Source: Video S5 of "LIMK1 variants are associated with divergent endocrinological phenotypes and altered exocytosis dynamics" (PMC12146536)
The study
The authors describe two people with different de novo LIMK1 missense variants. LIMK1 phosphorylates cofilin and so regulates actin. They stably express human wild-type or variant LIMK1 in rat insulinoma (INS-1) cells, which release insulin when stimulated, and compare exocytosis.

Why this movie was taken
It is the unprocessed view of an entire cell, accompanying a processed movie of exocytotic events. Cells were transfected with NPY-pHluorin, a vesicle cargo tagged with a GFP that is quenched at acidic pH and fluoresces at higher pH, so it reports vesicle exocytosis. The greyscale signal is presumably this marker. Imaging was by TIRF (60x objective), one image every 0.2 s: 15 s in low glucose/low potassium, then 60 s in 16.7 mM glucose/40 mM KCl. Whether the file includes the baseline is not stated. Single panel; the white line presumably outlines the cell. No clock or scale bar.

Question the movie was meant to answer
When, where and how do exocytotic events occur in a cell expressing this LIMK1 construct?

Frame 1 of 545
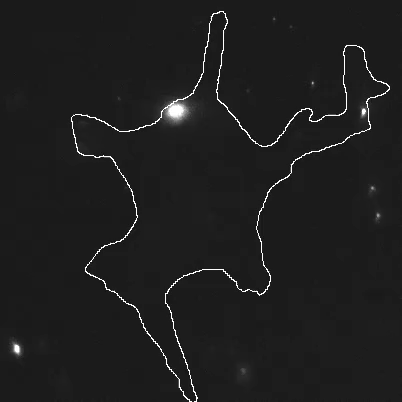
This insulin-secreting INS-1 cell stores cargo in dense-core granules whose proton pumps keep the lumen acidic, so NPY-pHluorin inside them is quenched. Normally, high glucose raises ATP and closes K-ATP channels, while high KCl depolarizes the membrane directly; either way, voltage-gated calcium channels open and calcium drives SNARE-mediated fusion of docked granules. Once a fusion pore opens, the lumen neutralizes and NPY-pHluorin should flash, then fade as cargo escapes or the granule reseals and reacidifies. Cortical actin helps control granule access to the membrane, and LIMK1 stabilizes filaments by phosphorylating and inhibiting cofilin. The experiment therefore asks whether this LIMK1 construct, probably Gly511Ala, changes the timing, place or course of fusion.

The cell has a broad body and several long processes, and its basal membrane looks quiet: almost the whole footprint is dark, as expected if granules are still acidic, though dark granules cannot be counted. Two signals lie within the outline, a large, intense one at the edge of the body near the base of a process and a compact one in a branched process. One frame cannot separate fresh fusion from persistently neutral compartments or debris, especially since similar spots lie outside the cell. It also cannot show whether stimulation has begun.

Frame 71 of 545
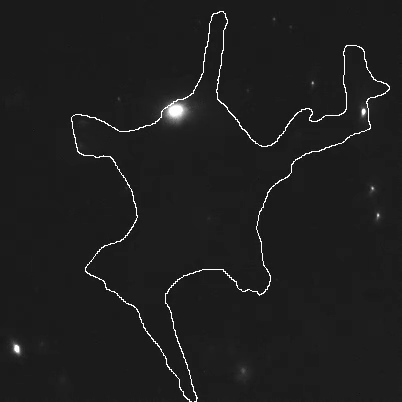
The cell shows no clear exocytosis over this stretch, about 14 s at 0.2 s per frame: its basal membrane stays dark, with no new NPY-pHluorin flash in the body or processes. Its granules are probably still acidic and unfused, as expected before calcium entry. These frames belong to the low-glucose, low-potassium baseline: the study's processed clip of what matches part of this cell's body carries a clock, and lining the two up places the stimulus later than this, near frame 90. The quiet is therefore the unstimulated state rather than a lag after stimulation.

The two bright signals inside the outline hold their place, which argues against fresh full fusion, where released cargo usually disperses within seconds. They are more likely stable, non-acidic deposits of the marker, cargo retained at the surface, or adherent debris, and should not be counted as secretion. A very weak spot near the middle of the body becomes slightly clearer, but so does a particle outside the cell, so slow focus drift is the likelier cause. This quiet period does not yet reveal any effect of the LIMK1 construct.

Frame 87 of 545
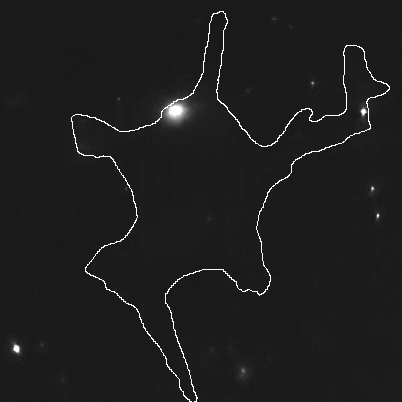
The cell still shows no resolvable exocytosis: no new NPY-pHluorin flash appears in the body or processes over these 16 frames, about 3 s at 0.2 s per frame. Its granules therefore probably remain acidic and unfused. The very faint spot near the middle of the body strengthens a little but does not flash or spread as a fusing granule would. A particle outside the cell sharpens over the same frames, so most of that gain is probably focus; the spot may be a weakly non-acidic compartment or a little retained cargo.

The two bright deposits also persist. Spots inside and outside the outline change shape together by the end, which points to a focus shift rather than secretion.

The clock in the study's processed clip, which appears to show part of this same cell, places the switch to high glucose and KCl near frame 90. These are then the last seconds of the baseline, and the focus shift may be the disturbance of solution being added. Silence is what an unstimulated cell should show, and it says nothing about the LIMK1 construct or cortical actin.

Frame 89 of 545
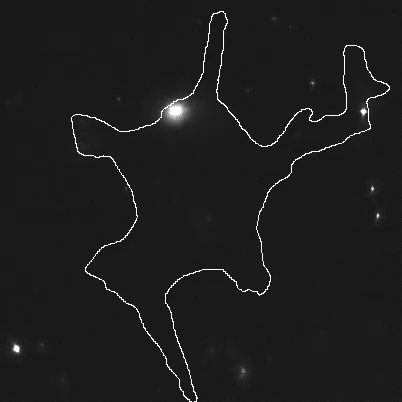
The cell still releases no detectable cargo: over these two frame intervals, about 0.4 s at the stated rate, no new NPY-pHluorin flash appears in its body or processes. Protons leave a granule within milliseconds of a fusion pore opening, so a fusion within the TIRF layer should brighten within a single frame. Its absence makes it likely that no labelled granule near the basal membrane opened a bright, lasting pore here, though a very dim or brief opening could be missed.

The large deposit's halo looks broader, but its core neither moves nor disperses, and small spots inside and outside the outline change shape in two abrupt steps. That fits a focus shift better than cargo spreading from a fused granule. It falls within about half a second of the switch to high glucose and KCl, placed near frame 90 by the clock of the study's matching processed clip, so it is probably the jolt of adding the solution. Depolarization and calcium entry would only now be starting, and the silence says nothing yet about LIMK1.

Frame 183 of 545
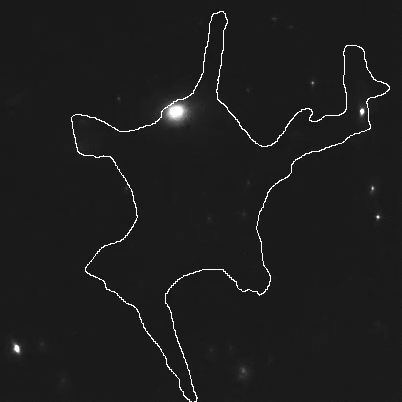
The cell now produces its first candidate fusions, all in a previously dark part of the body on the side toward the branched process. Two brief NPY-pHluorin flashes come 4 to 6 s after the switch to high glucose and KCl near frame 90. One appears within a single frame and lasts only about 0.6 s (frames 114 to 116). The other, about 2.6 µm away, builds over about a second and fades by 121, some 2 s in all. Timing soon after depolarization and sudden onset suit calcium-triggered pore opening, with the marker then escaping or being quenched as the granule reseals. Neither gives a resolvable spreading cloud, so the mode stays open.

Two longer-lived spots follow, about 3.5 µm apart: the lower shows faintly by about 150 and clearly by 164, the upper between 174 and 178. The study's processed clip shows spots in the same places. The lower one is still climbing at 183. An opening pore neutralizes a granule almost at once, so this slow climb, unlike the flashes, fits a weakly acidic compartment approaching the membrane, or its lumen losing acid gradually.

The large deposit and the older mid-body spot persist, supporting their exclusion as secretion. A few events in one cell cannot reveal an effect of LIMK1.

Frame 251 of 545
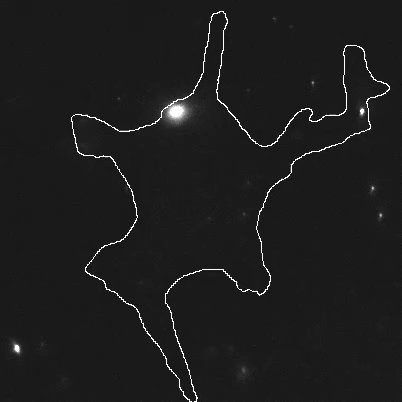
The cell shows no new exocytosis over these 68 frames, about 14 s at the stated rate: after the two brief flashes soon after stimulation, no further NPY-pHluorin flash or spreading cloud appears in its body or processes. With stimulation near frame 90, the cell is now about 32 s into high glucose and KCl, so a simple delay in solution exchange or depolarization cannot explain the quiet. Calcium may be triggering few further fusions, or few labelled granules may be ready at this membrane.

The two longer-lived spots behave differently. The lower one keeps brightening until about frame 220, gaining roughly half again, then levels off; the upper stays about constant. Such a gradual climb, without spread, makes a single sudden full release unlikely for the lower spot. It fits a compartment settling closer to the membrane or slowly losing acid, though a granule held open by a narrow pore remains possible for both.

One spot outside the cell wobbles while its neighbours stay still, so it is probably a loosely attached particle. Low secretion here cannot be assigned to LIMK1 without control cells.

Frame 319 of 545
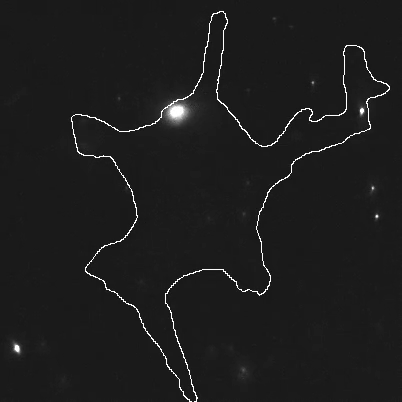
The cell still shows no clear exocytosis over these 68 frames, about 14 s at the stated rate: no new NPY-pHluorin flash or spreading cloud appears in the body or processes. With stimulation near frame 90, the cell is now about 46 s into high glucose and KCl, so its labelled granules near this membrane are apparently fusing rarely. Weak calcium entry, few docked granules or restrictive cortical actin could each explain that; the movie cannot tell them apart.

The two longer-lived body spots remain in place at nearly constant brightness, the lower one now for about 30 s. Such persistence makes full release still less likely and favours weakly non-acidic compartments, retained cargo, or granules held open by a narrow pore.

The loosely attached particle outside the cell makes its largest shift near frame 265, then only smaller steps. Its neighbours do not move, so this is local movement, not secretion.

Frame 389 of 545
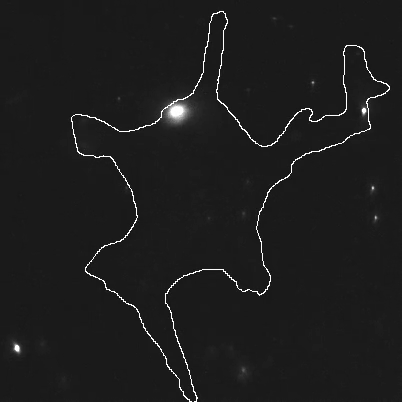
The cell still shows no clear exocytosis over these 70 frames: no new NPY-pHluorin flash or spreading cloud appears in its body or processes. The three faint body spots stay in place, again favouring weakly non-acidic compartments, retained cargo or narrow open pores over full release; the upper of the two facing the branched process is weakening slightly. A new faint spot becomes detectable near the tip of the branched process by about frame 362. It rises too slowly to be a sudden pore opening and may be a compartment moving into the TIRF layer.

The compact deposit in the branched process makes a small sideways step, about 0.1 µm, toward the process edge near frame 365, then stays there about as bright as before. Its neighbours do not follow, so this is local movement, not drift of the field. It could be a compartment moved by the cytoskeleton, a shift of the process itself, or a loosely attached particle; it is not secretion.

With the stimulus starting near frame 90, the stated 60 s of stimulation end at about this frame.

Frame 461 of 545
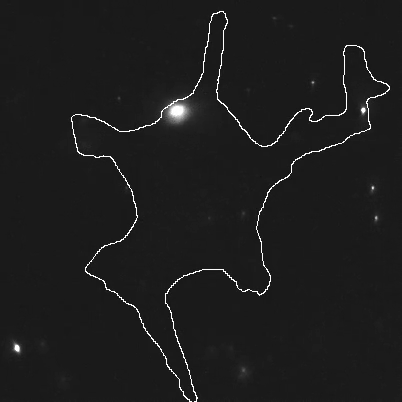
The cell gains and then loses its brightest transient compartment, near the tip of the branched process. The faint NPY-pHluorin spot already there strengthens near frame 392, climbs from 436 to a peak at about 440 to 446, nearly four times its level at 389, and vanishes by 451, most of it within about 1 s. It hardly widens and sheds no resolvable cloud. A slow gain followed by a rapid loss could be a compartment that approached the membrane, opened, and lost its cargo, but departure from the TIRF layer or closure with reacidification fits too. It lies beyond the stated 60 s of stimulation, so its trigger is uncertain.

The cell also loses the upper of the two body spots on the side toward the branched process, present since about frame 178. It drops to roughly half over two frames near 396, leaving a weak trace that fades by about 430, while the lower one and the mid-body spot persist. That selective loss argues against a focus change or general bleaching, but not between reacidification, departure and cargo loss.

The large deposit and the compact one in that process stay essentially in place, unlike freshly released cargo.

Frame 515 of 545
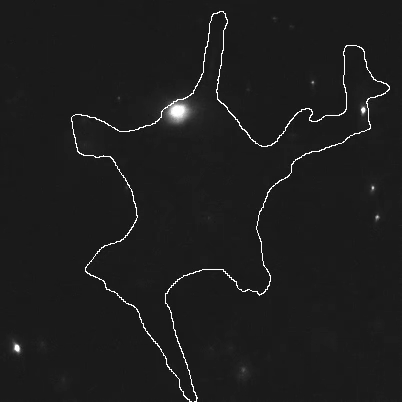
The cell loses another of its weak NPY-pHluorin compartments and still shows no clear burst of secretion. The lower spot on the side toward the branched process, present for over a minute, holds level until 483, brightens slightly for two frames, then disappears within about 1 s, leaving only a trace by 489. It shifts about 0.1 µm as it goes and sheds no resolvable cloud. The mid-body spot, though faint, remains, so a general loss of focus is an unlikely cause.

All three long-lived spots that arose during the recording, two in the body and one near the tip of the branched process, have now gone, each at its own time. A brief brightening followed by loss in a second could mean that a pore widened and cargo escaped, but departure from the TIRF layer fits as well. Resealing with reacidification is possible too, though a second is probably fast for proton pumps. My earlier preference for stable retained cargo is therefore weaker for these spots.

At 514 and 515 the process beside the large deposit brightens very slightly and the deposit's halo looks a little broader. This is too small to tell focus or scattered light from a real change in the cell.

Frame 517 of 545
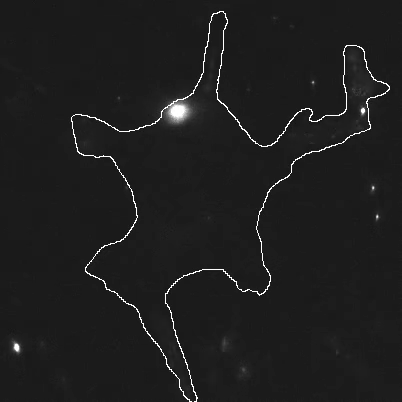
The cell's processes abruptly light up with NPY-pHluorin, its first widespread change. Over about 0.4 s at the stated rate, the branched process goes from nearly dark, with only a trace at 516, to a faint haze with fine speckles at 517, and the process beside the large deposit and the lower process brighten faintly too. The body stays mostly dark.

Such near-simultaneous, diffuse brightening is unlike scattered single-granule fusions. It probably means many acidic compartments are losing their proton gradient together. Ammonium does this: in INS-1 cells it rapidly brightens granules carrying NPY-pHluorin about ninefold [PMC4474633]. The study's two other whole-cell movies also end with a sudden cell-wide brightening, which suggests a deliberate final step such as ammonium chloride, though its addition is not marked. Thin processes may respond first because solution reaches them faster than the membrane under the body. New faint signals outside the outline, perhaps neighbouring cells, also favour a field-wide cause. Delayed secretion or a focus shift is much less likely.

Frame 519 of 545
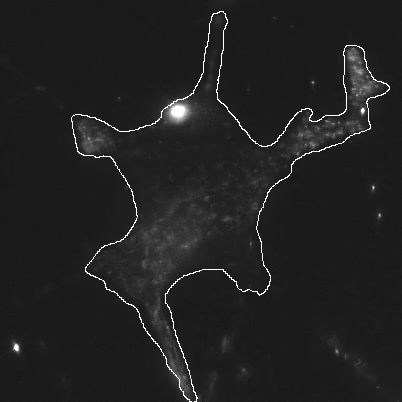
The cell's acidic compartments are probably losing their proton gradient throughout the footprint, unmasking NPY-pHluorin that was there all along. The processes lead: at 518 the tip of the branched process has already made most of its rise and the lower process over three quarters, the left process and the branched base lag, and the body shows only a trace. One frame later, about 0.2 s at the stated rate, the body fills with fine speckles over a haze. The upper process and lower-right lobe remain mostly dark, perhaps holding fewer labelled granules or lying farther from the coverslip.

The compact deposit in the branched process does not brighten, as expected if it is not acidic, and this argues against a focus shift; the large deposit is too bright to judge. A string of spots outside the outline, perhaps another cell's process, brightens too, and one nearby particle jumps, fitting added solution such as ammonium chloride, though the addition itself is not marked. Massive synchronous fusion is less likely, since no spreading clouds are resolved.

If so, the cell held many labelled granules near this membrane, which weakens my earlier suggestion that too few explained its silence.

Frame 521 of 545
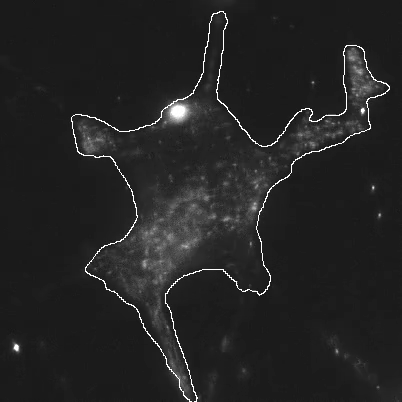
The cell's body is now catching up with its processes as its remaining acidic compartments probably lose their proton gradient. Most of the gain comes in the first frame, about 0.2 s at the stated rate: NPY-pHluorin brightens across the central band and in discrete puncta toward the branched process. It rises less by 521, when faint puncta also become clearer in the upper body. The tip of the branched process and the lower process barely change, suggesting their marker has already reached a new, less acidic steady state, while the left process and the base of the branched process are still rising modestly.

The puncta stay in place without spreading or fading, which fits cargo still enclosed in neutralized granules better than mass exocytosis, though so short an interval cannot exclude slow release. The haze between them is probably marker in deeper granules or Golgi compartments, blurred together. The sequence from processes to body still suits ammonium chloride reaching the membrane under the body last. The upper process and lower-right lobe remain mostly dark, so labelled granules near the coverslip appear unevenly distributed.

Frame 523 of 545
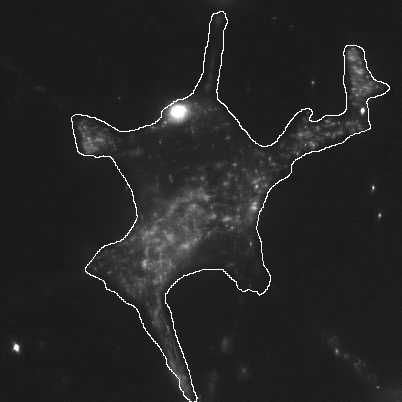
The cell's labelled compartments are approaching a new, less acidic steady state, with only a small further rise in NPY-pHluorin over about 0.4 s at the stated rate. Most of the remaining gain is in the body: the central band and the puncta toward the branched process brighten by roughly a tenth to a sixth of their whole rise. The left process creeps up a little, and the tip of the branched process and the lower process hold level. This slowing after a fast jump is what a lumen would show as a permeant base, probably ammonium chloride, equilibrates across its membrane. A burst of fusions would more likely shed cargo and fade.

The puncta keep their places, so most cargo is probably still enclosed. A curved band along the upper edge of the body's central haze is now a little clearer; it may be marker in Golgi or other secretory-pathway membranes around the nucleus, but nothing here labels either. The upper process and lower-right lobe remain mostly dark, which makes a mere delay in neutralization there less likely and supports sparse labelled cargo near the coverslip.

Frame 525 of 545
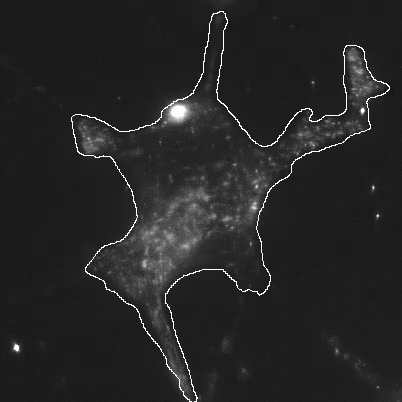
The cell's labelled compartments have now probably reached their new, less acidic steady state: NPY-pHluorin holds essentially level in the body and processes over these two frame intervals, about 0.4 s at the stated rate. The slight rise still seen in the body by 523 has all but stopped, as expected once a permeant base, ammonium chloride being my guess, has equilibrated faster than proton pumps can reacidify the lumens.

The puncta keep their places and the central haze keeps its curved upper band, with no spreading cloud, so most cargo is probably still enclosed. With so many compartments unquenched, though, a new fusion would cause little extra brightening, so this plateau can no longer report secretion sensitively.

One particle outside the cell steps sideways between 524 and 525 while its neighbour stays put. It is probably loosely attached and nudged by moving fluid, and it is not secretion.

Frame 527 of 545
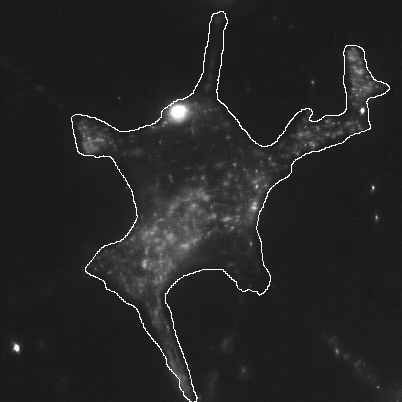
The cell's labelled compartments hold their less acidic state: over these two frame intervals, about 0.4 s at the stated rate, NPY-pHluorin stays level in the processes and at most creeps up by a few per cent in the body. There is no sign of reacidification, cargo loss or bleaching. If ammonium chloride is responsible, as is likely, its continued presence would keep buffering the lumens against their proton pumps.

The same puncta remain in place along the processes and body, and none flashes or spreads, so most cargo is probably still enclosed. The plateau adds no evidence about LIMK1, because it reports luminal pH across the labelled pool rather than the rate of fusion.

One of the two particles beside the cell shifts slightly again while its neighbour stays put, fitting a loose attachment in moving fluid.

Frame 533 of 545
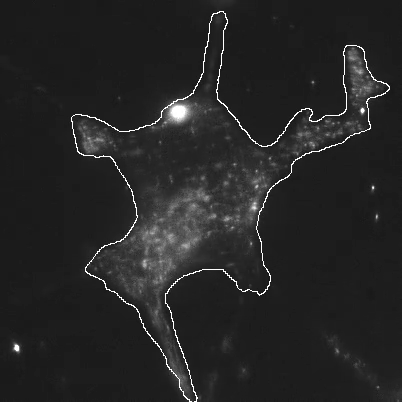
The cell's labelled compartments stay in their less acidic state: over these six frame intervals, about 1.2 s at the stated rate, NPY-pHluorin holds level in the processes and body, including the central haze. Neither bleaching of the newly unquenched marker, reacidification by the proton pumps nor loss of cargo is detectable on this time scale.

No punctum flashes or spreads into a cloud, and the brighter ones keep their places, so most cargo is probably still enclosed in granules that move little near the membrane. Docking or a cortical actin mesh could hold them there, but roughly a second is too short to judge their mobility, and without control cells it says nothing about LIMK1.

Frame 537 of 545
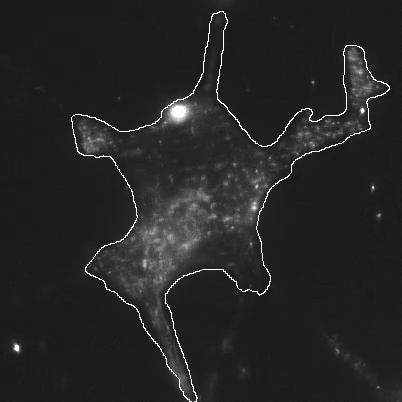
The cell's labelled compartments remain in their less acidic state: over these four frame intervals, about 0.8 s at the stated rate, NPY-pHluorin stays level in the body and processes. Steady reacidification or cargo loss is not supported here.

The puncta toward the branched process and in the left process keep their places, while the fine texture within the central haze changes subtly. Deeper granules or secretory-pathway membranes moving there could do this, but so could noise in an out-of-focus signal. No punctum flashes or spreads into a cloud, so most cargo is probably still enclosed, although this unquenched background would hide a weak fusion.

The lower of the two particles beside the cell steps sideways again by 537 while its neighbour stays put, consistent with a loose attachment rather than secretion.

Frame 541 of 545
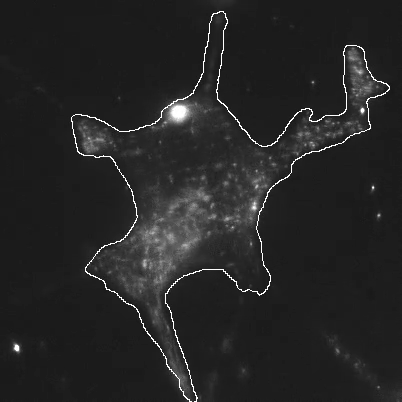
The cell's labelled compartments did not visibly change over these four frame intervals, about 0.8 s at the stated rate: NPY-pHluorin stays level in the processes and body, with no flash or spreading cloud. The near-plateau has now lasted roughly 4 s since the body caught up near 521. The proton pumps are not visibly restoring acidity, as expected if a permeant base, probably ammonium chloride, remains in the bath.

The brighter puncta, including the pair at the body edge toward the branched process, keep their places, and only the fine texture of the central haze varies. Granules there are probably tethered, docked or held in cortical actin, but which of these applies, and whether LIMK1 matters, cannot be told from this cell alone.

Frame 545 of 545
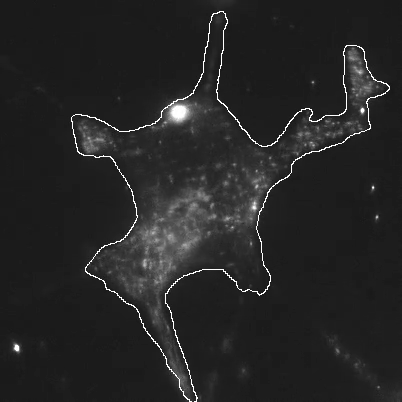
The cell ends the recording with its labelled compartments still in the less acidic state: NPY-pHluorin stays level in the body and processes over the last 0.8 s or so at the stated rate. The puncta at the body edge and in the branched process neither flash, spread nor move, so their cargo is probably still enclosed. The lower particle beside the cell steps again between frames 542 and 543 while its neighbour stays put, so it is probably loosely attached debris.

Over the whole movie, the cell shows many labelled compartments near its membrane but no full fusion with a resolved cloud. Its best candidates for release are the two brief flashes about 5 s after stimulation; the three slow, long-lived spots, two in the body and one near the tip of the branched process, are less certain. If the late brightening was ammonium chloride, as is likely, the cell had cargo but rarely released it visibly. Weak calcium entry, poor priming or restrictive cortical actin could explain that, but blaming the LIMK1 construct requires counts over many cells of each construct.

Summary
INS-1 cells store cargo in acidic granules that quench NPY-pHluorin. Normally, glucose and KCl drive calcium entry and SNARE-mediated fusion; the lumen neutralizes and the marker flashes. LIMK1 inhibits cofilin and so stabilizes actin, which can restrain or support granule access to the membrane; in other work, both disrupting and enhancing actin filaments raised glucose-stimulated insulin secretion [PMC10641669].

Times assume 0.2 s per frame. A processed clip from the same study matches part of this cell's body, and its clock places the switch to high glucose and KCl near frame 90. The baseline was quiet. About 4 to 6 s after the switch, two brief flashes appeared in the body facing the branched process, lasting about 0.6 and 2 s. Two weaker, long-lived spots followed in the same region, clear by frames 164 and 178, and were lost near frames 488 and 396. A slowly rising spot near the tip of the branched process peaked at 440 to 446 and vanished by 451. None shed a resolved cloud. Bright deposits present from the start persisted and are not evidence of fresh fusion.

From about 103 s (frames 514 to 517), NPY-pHluorin brightened through the processes, then the body, nearly levelling by about frame 523 and holding to the end. The cell's acidic compartments probably lost their proton gradient together, as ammonium makes NPY-pHluorin granules do in INS-1 cells [PMC4474633]. The study's two other whole-cell movies also end with a sudden cell-wide brightening, which points to a deliberate final step.

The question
The movie answers partly. When: candidate events begin about 4 s after stimulation and stay few. Where: mostly on the side of the body facing the branched process, with one near that process's tip. How: the two brief flashes are the best candidates for fusion, by transient pore opening or rapid cargo escape. The two body spots that last most of a minute or more could be granules with narrow pores, but the lower one's climb over roughly 10 s fits a compartment moving into the TIRF layer or slowly losing acid as well. The brightening from 514 to 523 reports the acidic labelled pool rather than secretion. The variant is still inferred from file order. The study's two other processed clips show more events, and in one of them most last under 2 s, but they are thresholded views of single cells, so rarer or longer events here cannot yet be attributed to LIMK1.

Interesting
1. Three compartments lit up slowly, stayed visible for seconds to over a minute, and then vanished separately; the tip spot and the lower body spot went within about 1 s, the lower after a slight brightening. They could be narrow pores that finally widened or closed, or compartments entering and leaving the TIRF layer; confidence is high for the time course, low for the cause. Brief acid pulses would quench marker still open to the bath, and a pH-insensitive cargo tag would distinguish reacidification from release or departure.

2. The processes brightened before the body, and the tip of the branched process before its base, by one to a few frames. A permeant base may have reached the membrane under the body last, or compartments there may resist neutralization; confidence in this order is high, in its cause moderate to low. Logged ammonium chloride addition with a dye in the solution would test access; bafilomycin would test proton pumping.

3. The unmasked cargo was uneven: puncta lay in some processes and at the body edge near the candidate events, while the upper process and lower-right lobe stayed dim. Granules may gather where cortical actin or microtubules hold them; confidence is high for the pattern, low for the mechanism. Imaging granules with actin and a membrane marker would separate local enrichment from poor adhesion, and comparing LIMK1 constructs or inhibiting LIMK would test its role.

